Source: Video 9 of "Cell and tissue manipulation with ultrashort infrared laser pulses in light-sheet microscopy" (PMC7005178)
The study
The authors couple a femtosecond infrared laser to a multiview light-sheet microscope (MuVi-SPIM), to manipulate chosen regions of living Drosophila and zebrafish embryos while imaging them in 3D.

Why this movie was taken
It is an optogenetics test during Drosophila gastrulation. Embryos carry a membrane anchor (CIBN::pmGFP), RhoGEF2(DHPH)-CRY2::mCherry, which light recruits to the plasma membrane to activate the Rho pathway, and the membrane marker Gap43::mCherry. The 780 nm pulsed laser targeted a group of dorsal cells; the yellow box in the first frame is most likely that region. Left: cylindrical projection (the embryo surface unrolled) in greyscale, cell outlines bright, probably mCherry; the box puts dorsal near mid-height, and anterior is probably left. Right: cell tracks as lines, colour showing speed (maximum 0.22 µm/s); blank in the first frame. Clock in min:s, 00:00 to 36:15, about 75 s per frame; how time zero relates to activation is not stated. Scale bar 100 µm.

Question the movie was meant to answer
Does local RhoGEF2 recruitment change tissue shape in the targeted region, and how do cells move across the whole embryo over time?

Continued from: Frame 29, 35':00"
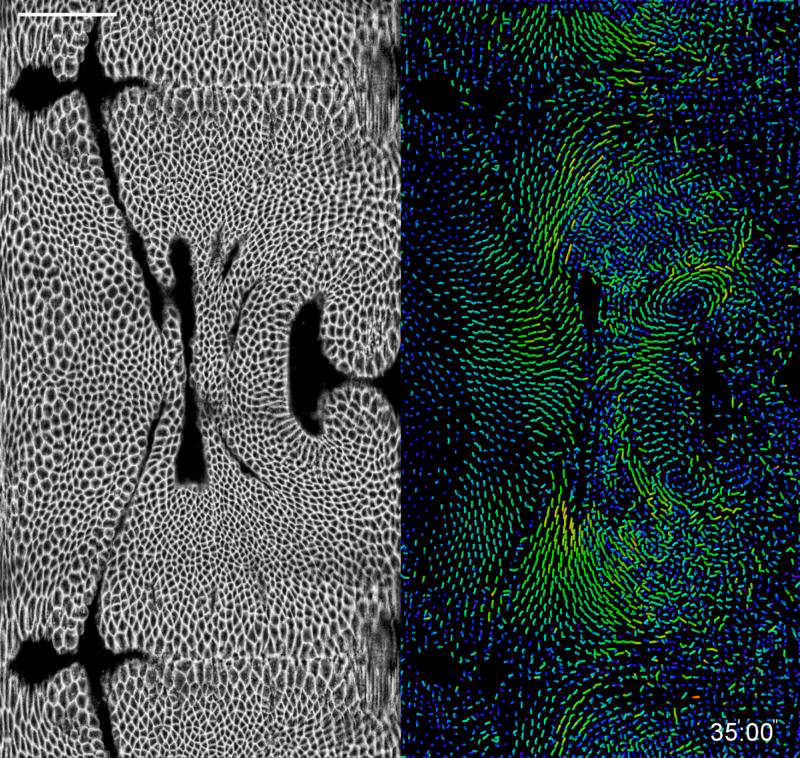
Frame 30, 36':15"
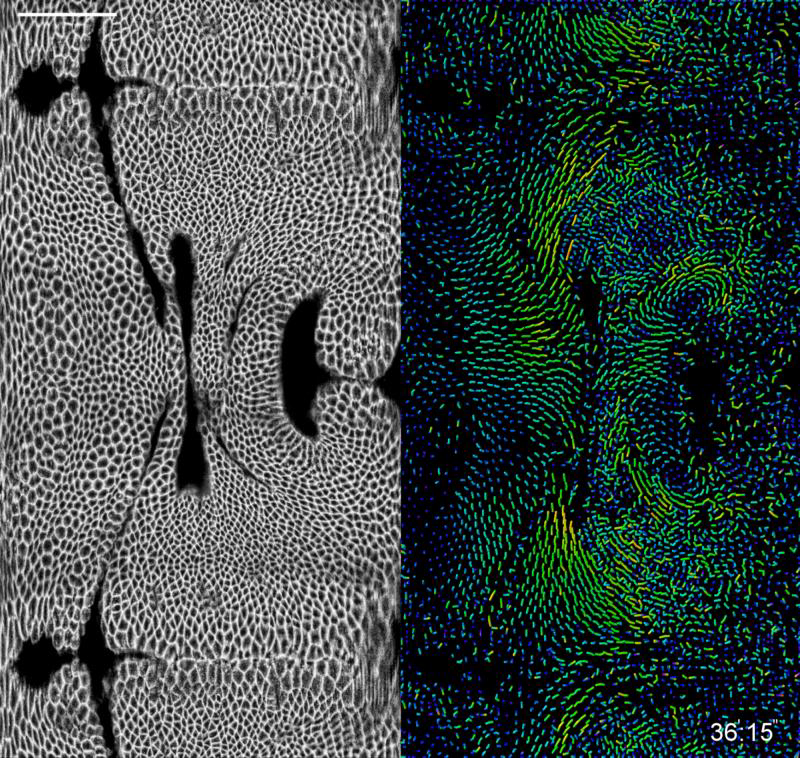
The germband keeps driving the midgut pocket forward while the folds around it tighten. The pocket's anterior rim advances about 9 µm in 75 s and bows into a curved crescent, its cells still drawn out radially. The posterior creases barely move, so the dorsal sheet between shortens again, to roughly 50 µm. Behind the pocket, the two lips press closer along the midline.

The anterior dorsal fold pinches shut at mid-length, probably as its walls come together while more tissue tucks in; cells from the head and from the patch side still move toward it. The crease joining it to the cephalic furrow has largely faded, so that link was shallow and transient. An outer posterior crease also shallows. Ventrally, the head opening nearly pinches off from the cephalic furrow as the seam closes.

Cells at the targeted site remain polygonal and move with the flank. Overall, activation was followed by a brief, measurable inward pull on neighbours, but no lasting ectopic furrow clearly separable from endogenous folding, and no block to gastrulation. An embryo of this study without Rho activation makes two dorsal folds at similar positions and a cephalic furrow that does cross dorsally, so effects on fold depth and on that furrow remain possible but unproven.

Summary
The blastoderm is one adherent epithelium around yolk, so local actomyosin contraction moves distant cells. It began as a smooth mosaic (00:00). Targeted dorsal cells became locally active from about 05:00 to 06:15; by 08:45 they had drawn flanking rows about 8 µm closer together, then crumpled and darkened (11:15). Meanwhile the ventral mesoderm furrow and the lateral cephalic furrow appeared. The mesoderm gap opened fully by 15:00, and flank cells streamed toward it (17:30). By 21:15 germband extension dominated: flank cells moved rearward, dorsal cells forward, and the patch, where axial flows met, stayed still at its centre with a dark depression at each end. The ventral seam closed along most of the trunk by 27:30. Polygons reappeared at the targeted site, and the anterior depression grew into a fold about 265 µm long by 36:15. The posterior midgut pocket advanced roughly 75 µm from 21:15 to 36:15, carrying pole cells inward and compressing the dorsal sheet; germband extension, still accelerating at the end, probably drives this together with midgut contraction.

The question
The first half is answered in part: yes for a modest local contraction. Between 06:15 and 08:45 the surface enclosed by the patch's immediate neighbours shrank by about 12%, while matched dorsolateral areas grew slightly, and the patch then left the surface in places before any long dorsal fold appeared. This matches optogenetic RhoGEF2 in other embryos, where activated dorsal cells constrict and ingress within about 6 min [PMC6006163]. It partly sprang back by 12:30. RhoGEF2 localization, depth and a light-only control are not shown, so laser damage is not excluded. The later depressions lie where two dorsal folds form in an embryo of this study without Rho activation, so they mix local and endogenous folding. The second half is answered well: ventral convergence (11:15, 17:30), then whorls and axial flow (21:15), then flow into the dorsal folds (36:15). Tracks lack direction, but following the outlines between frames gives it.

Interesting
First, the patch forms a still island at 21:15 that is moving with its flank by 35:00. It sits where backward head flow meets forward trunk flow, and tissue closes on both its ends, so stillness needs no anchor. Rho-driven stiffening or attachment to the vitelline membrane could still contribute. Cutting around the patch and imaging its contact with the vitelline membrane would help.

Second, the cephalic furrow never joins across the dorsal side, while the fold just behind it becomes very large. In an embryo of this study without Rho activation, the furrow does cross and the two dorsal folds stay short up to an earlier stage. In other embryos, losing the cephalic furrow causes extra folds nearby through compression [PMC12527948], so the patch may hold the furrow open and shift compression to the fold behind. Confidence is low from one comparison; activating elsewhere, or not at all, would test it.

Third, the crumpled patch gives way to ordered polygons by 27:30. Dorsal furrows made by Rho activation revert within about 4 min of stopping the light [PMC7717907], and CRY2 binding decays with a half-life near 5 min [PMC6006163], so relaxation is plausible. But the surface enclosed by the neighbours kept shrinking, to about 70% by 27:30 and 60% by 36:15, so neighbours may have closed over sunken cells. Depth sections, tracking marked cells, and myosin imaging after repeated activation would decide.

